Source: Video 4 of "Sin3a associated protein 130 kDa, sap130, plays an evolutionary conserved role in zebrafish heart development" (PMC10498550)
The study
The authors study zebrafish embryos mutant for sap130a or sap130b, two genes related to mammalian SAP130, a protein of the SIN3A/HDAC chromatin-modifying complex. They examine heart form, gene expression and heart function.

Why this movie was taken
It belongs to a set of live recordings of the contracting ventricle at 48 hours post fertilization, in control, maternal-zygotic sap130a mutant and maternal-zygotic sap130b mutant embryos. The file carries no label, so its genotype is unsure; by file order it may be a sap130b mutant. The myl7:EGFP transgene labels the heart with green fluorescent protein, shown here in grey. Embryos were anaesthetised with tricaine, held in agarose in lateral view (anterior left) and filmed by light-sheet microscopy, 100 frames at 50–75 frames per second. Single panel; no clock or scale bar. Ventricle length and diameter were measured at the fullest and most contracted frames to estimate volumes.

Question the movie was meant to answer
How does the ventricle change in size and shape through the heartbeat in this embryo?

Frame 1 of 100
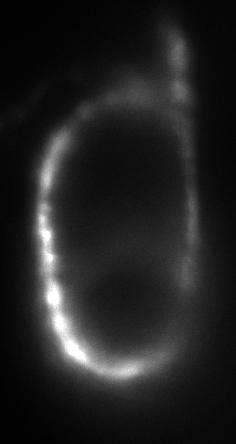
The ventricle of a two-day-old zebrafish heart appears here in optical section, as a closed sac of muscle around a wide lumen. myl7:EGFP marks the cardiomyocytes; the endocardium lining them and the blood they pump are unlabelled, so the chamber looks dark. At this age the ventricular wall is known to be about one cardiomyocyte thick, before trabeculae form. The brighter swellings along the anterior wall are probably individual cell bodies, thickest around the nucleus. The posterior wall is dimmer, which may reflect depth or illumination rather than weaker expression. A strand of labelled muscle continues beyond one end of the chamber, probably toward the outflow tract or atrioventricular junction, though one plane cannot settle which.

In each normal beat, the atrium fills the ventricle, then excitation spreads through coupled cardiomyocytes, calcium rises, and sarcomere shortening ejects blood. The 100 frames span roughly 1.3–2 seconds, probably several beats, and test how far this wall shortens and re-expands, in an embryo that may lack sap130b.

A single still cannot fix the phase of the beat. The smoothly convex outline suggests relaxed or relaxing muscle, but the wall still forms a thick, nearly continuous band toward the free end, and haze from nearby out-of-plane muscle crosses the lumen. The ventricle is therefore probably only partly filled.

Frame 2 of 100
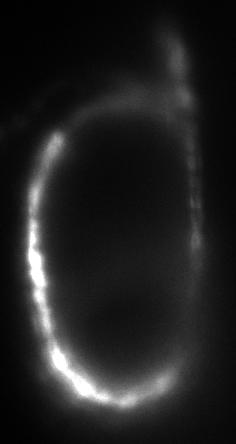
The ventricle is still filling, so frame 1 caught it only part-full. Within one frame interval, about 13–20 ms at the stated rate, the lumen gains roughly a tenth in both length and width. The anterior and posterior walls move apart, which rules out simple drift of the heart. Most of the lengthening comes from the rounded free end, while the end near the labelled strand stays nearly in place, probably tethered by its connections to the neighbouring heart segment.

Such rapid expansion fits blood being pushed in by atrial contraction, with relaxed ventricular cardiomyocytes stretching passively, though neither the atrium nor blood flow is visible. The anterior wall now looks thinner between its brighter swellings, consistent with stretch, although cells shifting through the optical plane could contribute. This wall is therefore compliant enough to distend quickly; its contraction remains untested.

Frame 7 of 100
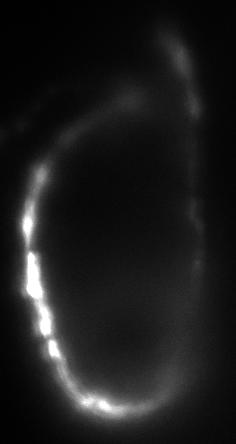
The ventricle finishes filling and starts to contract within these five intervals (roughly 65–100 ms), so its modest net change hides a turning point. Its section grows by about a tenth up to frame 5, the fullest point, as both walls move apart. By frame 7 the anterior and posterior walls have both moved back inward, and nearly all that gain is lost. Length peaks slightly later: the free end extends until about frame 6 and has barely retracted by frame 7. Narrowing therefore starts before shortening, probably as force builds first in the chamber body while the free end is still being pushed out.

The basal anterior shoulder flattens and the bright anterior cardiomyocytes shift toward the free end. The wall at the free end is thinnest near frame 5 and narrow dim gaps appear between bright swellings, as expected if cells are stretched. However, the swellings change pattern and the posterior wall fades, so twisting or tilting is probably also carrying different cells through the plane.

The labelled strand tilts and shifts slightly toward the chamber, so its attachment is less fixed than I suggested. A dark gap opens between it and the chamber roof at about frame 6, as contraction begins, possibly a chamber opening entering the section.

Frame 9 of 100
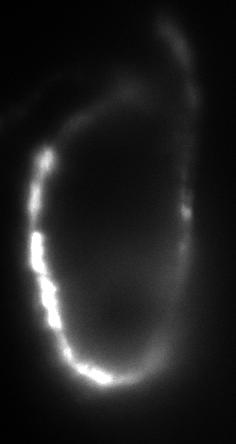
The ventricle is now clearly contracting, continuing the narrowing that began before frame 7. Over two intervals (about 27–40 ms), the lumen narrows by about a tenth and shortens slightly less. Both walls move inward and the free end is drawn toward the base, which simple drift cannot explain. Narrowing and free-end retraction both proceed at nearly the same pace in the two intervals, as expected from steady sarcomere shortening while calcium is high. No contraction wave is resolved at this frame rate.

The anterior cardiomyocytes now sit closer together, and the dim gap between two lower swellings closes, consistent with cells shortening and thickening. The posterior wall brightens, though, so cells are probably also rotating into the plane.

If the chamber behaves as an ellipsoid, these changes imply roughly a quarter less volume. Ejection is therefore probably under way, although no blood or valve is visible. The gap beside the roof persists, and its identity remains unsettled.

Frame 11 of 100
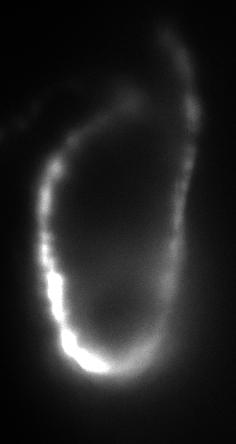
The ventricle is still contracting at a fairly steady pace, with no sign that shortening is ending. Over these two intervals (about 27–40 ms), its lumen narrows by another tenth or slightly more and shortens by somewhat less. Both walls move inward, and the free end and roof approach each other. An ellipsoid model would put the volume near half that of frame 7, a rough estimate because the section may also shift.

The labelled strand descends a little with the roof, suggesting that the shortening muscle pulls on its basal connections. The posterior wall becomes slightly concave below the base, so narrowing is stronger in the chamber body than at its basal attachment.

At the free end, cardiomyocytes crowd into a thicker, more continuous band, as expected when sarcomeres shorten cells of nearly constant volume. The posterior wall brightens along its length while the upper anterior cells dim, so rotation through the plane probably contributes. The gap beside the roof remains; its unlabelled valve tissue and blood flow stay unseen.

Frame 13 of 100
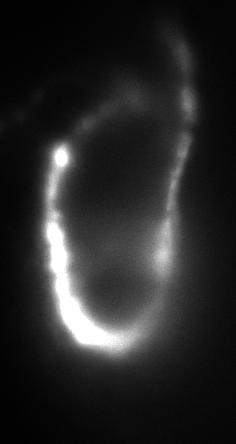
The ventricle is still contracting, and shortening now about matches narrowing: over these two intervals (about 27–40 ms) the lumen loses roughly a tenth in each direction. The free end retracts faster in the second interval, so systole is not yet tapering. With the same ellipsoid assumption, volume may be a little over a third of that at frame 7.

The roof and labelled strand now move slightly away from the free end, reversing their earlier descent. The base is therefore mobile, perhaps shifted by recoil or by neighbouring segments, and the free end still supplies all of the shortening.

Cardiomyocytes near the free end merge into a thicker, continuous band. One anterior shoulder cell becomes compact and very bright, consistent with shortening, although rotation into focus could do the same. The posterior wall bends more sharply inward below the base, above a brightening bulge. Haze in the lumen probably comes from out-of-plane walls closing in. The gap between roof and strand stays open, as expected for a chamber opening, but its identity is unproven.

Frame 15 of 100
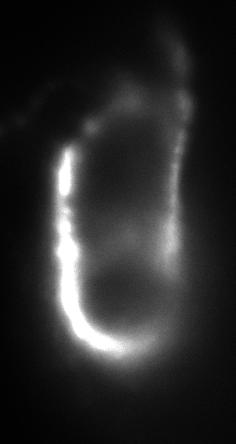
The ventricle reaches the end of systole in this interval (about 27–40 ms): its section is smallest near frame 14 and scarcely larger at frame 15. Different regions turn at different times. The basal half and mid-body lose nearly another tenth of their width, mostly because the anterior wall moves inward. The lower body meanwhile widens by about a tenth as its posterior side moves outward. The free end rises slightly, then drops back, leaving length nearly unchanged.

The posterior wall loses its concavity: its basal part moves inward while its bulge shifts outward and toward the base. The chamber becomes parallel-sided, which makes the ellipsoid volume estimate less secure. The lower body may be relaxing first, but because both its sides shift posteriorly, tilting or twisting probably contributes.

The compact bright shoulder spot lengthens into a streak within one interval, so rotation into the plane, or a neighbour entering it, now looks likelier than cell shortening. The band at the free end thins, either from early local relaxation or from cells leaving the section. Lumen haze persists, consistent with nearby out-of-plane walls. The chamber as a whole has not clearly begun refilling.

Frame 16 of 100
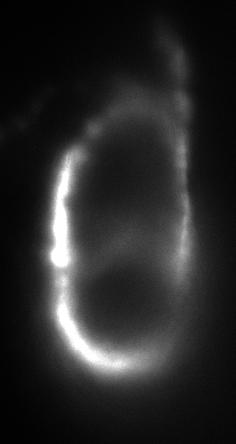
The ventricle has begun to relax and refill, so frame 15 was near the end of systole for this beat. In one interval (about 13–20 ms) its lumen regains roughly 15% in width, more in the lower body, and lengthens by several percent. The anterior and posterior walls move apart while the free end extends, which tilting alone would not easily produce.

Cardiomyocytes are probably lowering their calcium and releasing cross-bridges, letting elastic recoil and incoming blood spread the wall, though neither is visible. The speed recalls the filling step to frame 2. A dim gap reopens in the lower anterior wall and the free-end band slims further, consistent with stretch, although cells leaving the section could contribute. The free end's slight drop in frame 15 may therefore have been early relaxation.

Dim labelled muscle now bridges the gap between roof and strand, so either an opening has narrowed or, equally possible, it has left the plane.

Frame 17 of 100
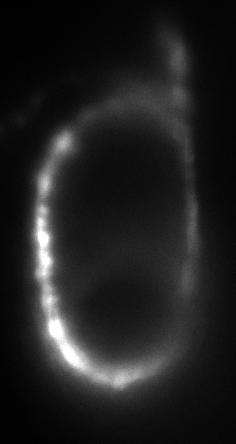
The ventricle is refilling faster than in the previous interval, so it has entered rapid filling. In this single interval (about 13–20 ms) the lumen widens by roughly a quarter and lengthens by nearly a tenth. Most of the widening comes from the anterior wall, with a smaller outward shift of the posterior wall. On the ellipsoid assumption, volume rises by more than half, probably as incoming blood, likely from atrial contraction, distends muscle that is releasing its cross-bridges.

The anterior cardiomyocytes change from a thick, continuous band into a thinner chain of separate swellings, as expected when relaxing cells are pulled longer. Their rapid change in pattern means some rotation through the plane probably contributes. The lumen haze fades, which supports the idea that it came from out-of-plane walls, now moving away.

The roof and strand remain bridged. An inflow opening should be open during filling, so the bridge more likely reflects a plane shift or another opening, but the section cannot decide.

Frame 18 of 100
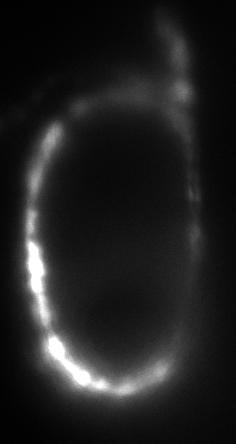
The ventricle is still in rapid filling, but widening has slowed and the stretch is now more even. In this single interval (about 13–20 ms) the lumen widens by nearly a tenth and lengthens by about 5%, roughly a quarter more volume on the ellipsoid assumption. The free end and roof move apart, so the base, not only the free end, now contributes to lengthening. That is expected if incoming blood distends the whole chamber, though the flow itself is unseen.

The anterior cardiomyocytes look pulled out: the compact shoulder swelling becomes a longer streak, and the wall narrows to a thin, dimmer link between two bright lower groups. The fading lower posterior wall and newly bright patch near the free end suggest that cells are also shifting through the plane.

The step resembles that to frame 2, so a beat may last about 16 frames, or 210–320 ms. That would be near or above the rate of about 176 beats per minute reported for control embryos at two days (PMC8558220), so the next peak must confirm it.

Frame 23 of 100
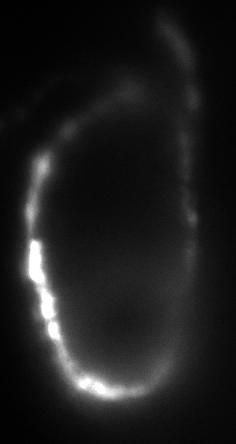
The ventricle has finished filling and started its next contraction, so its nearly unchanged size hides a turning point. Filling slows until about frame 21, when the lumen is several percent wider and longer than in frame 18. By frame 23, both walls have moved inward and the free end has retracted, losing all of the gain in width and most of that in length. Cardiomyocytes are probably generating force again after a new calcium rise.

Fullness recurs about 16 frames after the first peak at frame 5, and contraction restarts about 15 frames after its first onset, so the beat lasts 15–16 frames, or roughly 200–320 ms. This supports a fast, repeating rhythm, provided the stated frame rate applies.

The anterior shoulder flattens and bright cells slide toward the free end during late filling, as in the previous beat. Two lower swellings draw closer as contraction starts, while a dim stretch below them persists. The roof–strand gap reopens at the onset of contraction, as it did near frame 6, having been bridged during refilling. That timing favours an outflow opening over an inflow one, although repeated twisting could bring the same gap into section.

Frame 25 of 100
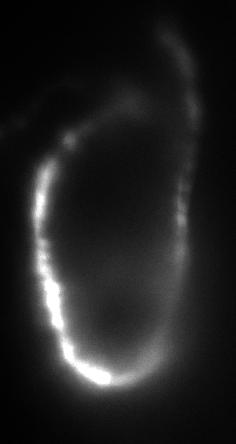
The ventricle is now well into its second ejection, with both axes shortening together as in the previous beat. Over these two intervals (about 27–40 ms) the lumen narrows by a little over a tenth and shortens by about a tenth, roughly 30% less volume on the ellipsoid assumption. The free end rises faster in the second interval, as expected while cross-bridge force builds. The roof and labelled strand descend toward it throughout, so the base again contributes to shortening, as around frame 11.

The two lower anterior swellings merge, then the dim stretch beneath them fills with bright muscle and the free-end cells fuse into one band, consistent with cardiomyocytes shortening and thickening. But the brightest mid-anterior cell dims while its upper neighbours and the posterior wall brighten, so rotation through the plane recurs.

The roof–strand gap stays open during contraction, as in the first beat, which mildly strengthens the outflow interpretation, though no valve or blood is visible.

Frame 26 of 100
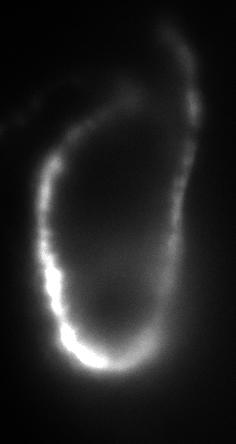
The ventricle is still ejecting, now mainly by narrowing its body below the base. In this single interval (about 13–20 ms) the lumen loses nearly a tenth of its width there, mostly because the posterior wall moves inward while the lower anterior wall barely moves. The free end retracts clearly, but the roof moves the same way, so the lumen shortens by only a few percent.

The roof's reversal and the posterior wall's inward bend below the base also appeared around frames 11–13. Their return makes them a repeatable part of contraction, possibly the base being pulled or recoiling with neighbouring segments, rather than chance drift.

Cardiomyocytes at the free end form a shorter, thicker band, and the muscle on its posterior side broadens and brightens, as expected from shortening cells. The compact shoulder spot spreads into a smooth streak, however, so rotation through the plane probably contributes too. The roof–strand gap remains open.

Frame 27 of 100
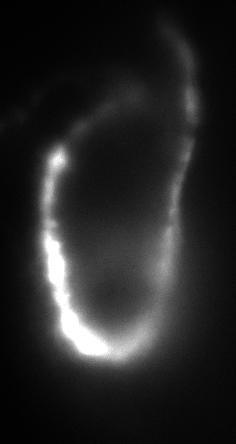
The ventricle is still ejecting, and the anterior wall now does most of the narrowing, whereas the posterior wall led in the previous interval. In this single step (about 13–20 ms) the lumen narrows by roughly 5% and shortens by a few percent as the free end retracts. That is perhaps 15% less volume on the ellipsoid assumption, with no sign yet of systole ending.

The thin link between the two lower anterior groups fills in and the free-end band thickens, as expected when sarcomeres shorten cells of nearly constant volume. The posterior wall bends further inward below the base, above a brightening bulge.

A compact bright shoulder spot returns with this shape, as at frames 12–13, and the whole chamber most resembles frame 12, supporting a beat near 15 frames. However, a spot that was a streak one frame ago is more likely a cell rotating into the plane than one abruptly shortening. The roof–strand gap stays open.

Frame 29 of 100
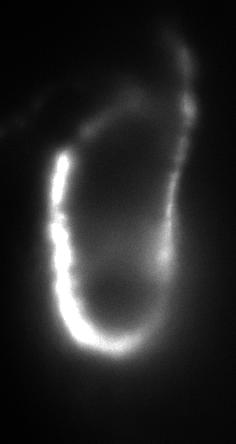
The ventricle is still narrowing while its lengthwise shortening slows markedly, so this second systole is probably close to its end. Over these two intervals (about 27–40 ms) the lumen loses about a tenth of its mid-body width but only about 5% of its length. The anterior wall advances throughout, while the posterior wall stops moving inward after the first interval. Wall segments therefore finish shortening at different times, or the chamber tilts as it empties; the slight posterior shift of its lower body favours some tilt.

The compact shoulder spot becomes brightest at frame 28, then abruptly becomes a long streak; the posterior bulge shifts toward the base, and the free-end band thins. The same sequence ran over frames 13–15, supporting a beat of about 15 frames, or 200–300 ms, and a reproducible twist carrying the same cells through the section. Early local relaxation could also thin that band, but the lumen has not begun refilling. The roof–strand gap remains open.

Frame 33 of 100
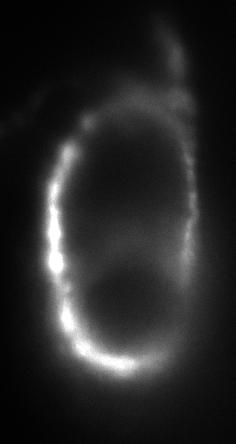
The ventricle has passed its contraction minimum and entered rapid refilling. Width reaches its minimum near frame 30 and the free end is most retracted around frame 31, after which both walls spread quickly. Compared with frame 29, the lumen is roughly 30% wider and several percent longer, perhaps three-quarters more volume if ellipsoidal. The mid-anterior wall starts to move out before the basal posterior wall, which then takes the larger step in the last interval while the anterior wall pauses. The free end extends mainly in that interval too, so widening leads lengthening, probably as cross-bridges release and blood enters.

The anterior cardiomyocyte band splits below a bright swelling, and that break becomes a dim stretch as the wall thins, consistent with stretch plus some rotation. Lumen haze and the posterior bulge fade only in the last interval. The bulge's jagged edge at frame 32 is probably fast motion during readout, not torn muscle.

The roof–strand gap is bridged as refilling starts, as at the end of the first systole, favouring an outflow opening, though twist remains possible. Refilling restarts about 16 frames after its first onset, against 15 for contraction, so a beat of 15–16 frames, or 200–320 ms, still fits.

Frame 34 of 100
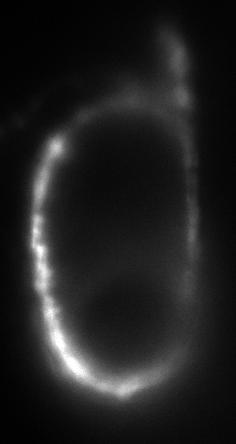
The ventricle is still in rapid filling and now expands strongly along both axes, so lengthening has caught up with the widening that led it. In this single interval (about 13–20 ms) the lumen gains roughly 15% in width and a tenth in length, perhaps 40% more volume if ellipsoidal. The anterior wall and free end surge outward while the posterior wall, which had just taken its own outward step, and the roof stay nearly in place. A posterior step followed by an anterior surge also marked frames 15–17, so the uneven spread recurs. The two sides may relax or be loaded at different moments, or the chamber may swing as it fills.

The anterior cardiomyocytes draw out into a longer, thinner, more evenly lit band, as expected when incoming blood stretches relaxing muscle. However, the dim break fills in rather than widening, and the posterior wall fades, so different cells are probably rotating into the section. That weakens my reading of the break as stretch. The lumen haze clears further as the chamber opens, and muscle still bridges roof and strand.

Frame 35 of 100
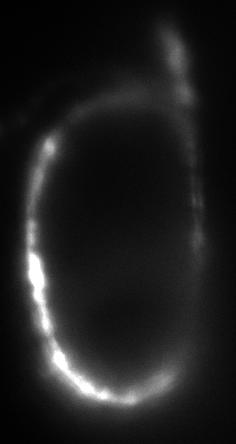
The ventricle is still filling quickly, but the surge is easing and the stretch is now shared by both sides. In this single interval (about 13–20 ms) the lumen widens by about 8% and lengthens by about 5%, perhaps 20–25% more volume if ellipsoidal, roughly half the previous step. The posterior wall, nearly still during the anterior surge, now moves outward about as far as the anterior wall. Its earlier pause was therefore brief, which fits a wall that spreads in alternating steps rather than one side being firmly held.

The anterior cardiomyocytes separate into bright swellings joined by thin, dimmer links, as expected when incoming blood stretches relaxed cells between their thicker bodies. Slower wall motion may also blur them less, and the newly bright mid-anterior group and fading lower posterior wall again suggest rotation through the plane.

This pattern closely resembles frame 18, 17 frames earlier, which favours a beat of about 16–17 frames, or roughly 210–340 ms. Dim muscle still bridges roof and strand.

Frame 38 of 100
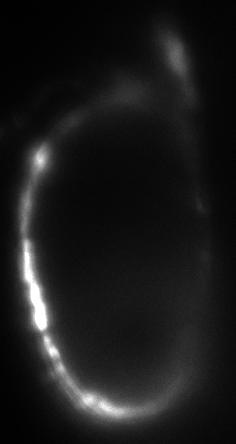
The ventricle is in late filling: it is still growing, but much more slowly. Over three intervals (about 40–60 ms) its lumen widens by about 7% and lengthens by about 4%, perhaps a fifth more volume if ellipsoidal, about as much as the single step to frame 35 added. Outward motion of the anterior wall is greatest in the first interval, while the free end keeps extending through the last, so lengthening outlasts the anterior wall's spread. Incoming flow is probably waning or the stretched wall is stiffening. Contraction has not visibly begun.

Bright mid-anterior cardiomyocytes slide toward the free end, and the lower wall thins beneath a narrow break, as expected from stretch. The posterior wall fades, however, so twisting recurs. The shoulder streak becomes compact while the chamber lengthens, which favours rotation into the plane over cell shortening.

The roof–strand gap begins to reopen before any visible ejection. That weakens my outflow interpretation and makes changing tilt or twist more plausible.

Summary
The ventricle works as a compliant muscular sac. Blood, probably pushed in by the atrium, stretches relaxed myl7:EGFP-labelled cardiomyocytes. These then shorten, thicken and draw the wall inward. Neither blood, valves, calcium nor atrium was visible.

Times assume 50–75 frames per second. The ventricle was fullest near frame 5 (about 0.05–0.08 s), contracted to a minimum near frame 14 (0.17–0.26 s), then refilled until about frame 21 (0.27–0.40 s). Its second contraction was narrowest near frame 30 (0.39–0.58 s) and its free end most retracted near frame 31. It was fullest again at frame 38 (0.49–0.74 s). The same cycle continued to the end, with peaks near frames 55, 72 and 90. Contraction took about 9–10 frames and refilling 7–8.

The anterior and free-end walls thickened into a continuous band when small and thinned into separate swellings when full. Cells also moved through the optical plane, so the chamber probably twists or tilts. The first contraction recurred after 15 frames and later ones every 17–18, or 200–360 ms overall.

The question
The movie answers this largely, for one section. The ventricle changes from a broad, smooth oval when full (frames 5, 21 and 38) to a narrower, shorter chamber whose posterior wall first bends inward (frames 12–13 and 27–28) and then straightens (frames 15 and 30). Between frames 29 and 38, lumen width differs by roughly 40% and length by about 25%. Section area falls to a little over half of its peak in every complete beat. An ellipsoid would then hold about two-thirds to three-quarters less volume when contracted. Twisting, a faint posterior wall and the single section make that estimate uncertain. Vigorous, repeatable contraction is clear, but without a confirmed genotype, scale or matched control, the movie cannot show whether loss of sap130b alters it.

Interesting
First, the wall does not move uniformly. At end-systole the basal half still narrows while the lower body already widens (frames 13–15). In early refilling the basal posterior wall steps outward just before the anterior wall surges (frames 15–17 and 32–34), and this order recurs in later beats. This could reflect regional differences in activation, load or fibre direction, or tilting of the whole chamber. I am fairly sure of the pattern, not the cause. Calcium imaging with gated three-dimensional reconstruction could separate these.

Second, the same bright shoulder cell or cells appear as a spot, then a streak, at the same phase (frames 13–15 and 28–29). This suggests reproducible twist, with moderate confidence. Tracking labelled nuclei in three dimensions would measure it. The roof–strand gap also follows the beat: it opens at peak filling or the onset of contraction and is bridged as systole ends. An outflow opening or twist could do this; valve and blood-cell labels could identify it.

Third, the rhythm is steady apart from the shorter first beat, after which the chamber filled to an area about 4% smaller than in later beats. Less filling time may explain this, with low confidence from one short interval. A beat of 17–18 frames means roughly 170–260 beats per minute; about 176 is reported for control embryos at this age (PMC8558220), so the slower frame rate would make this heart ordinary. Longer timestamped recordings in mutants and siblings would test both points.

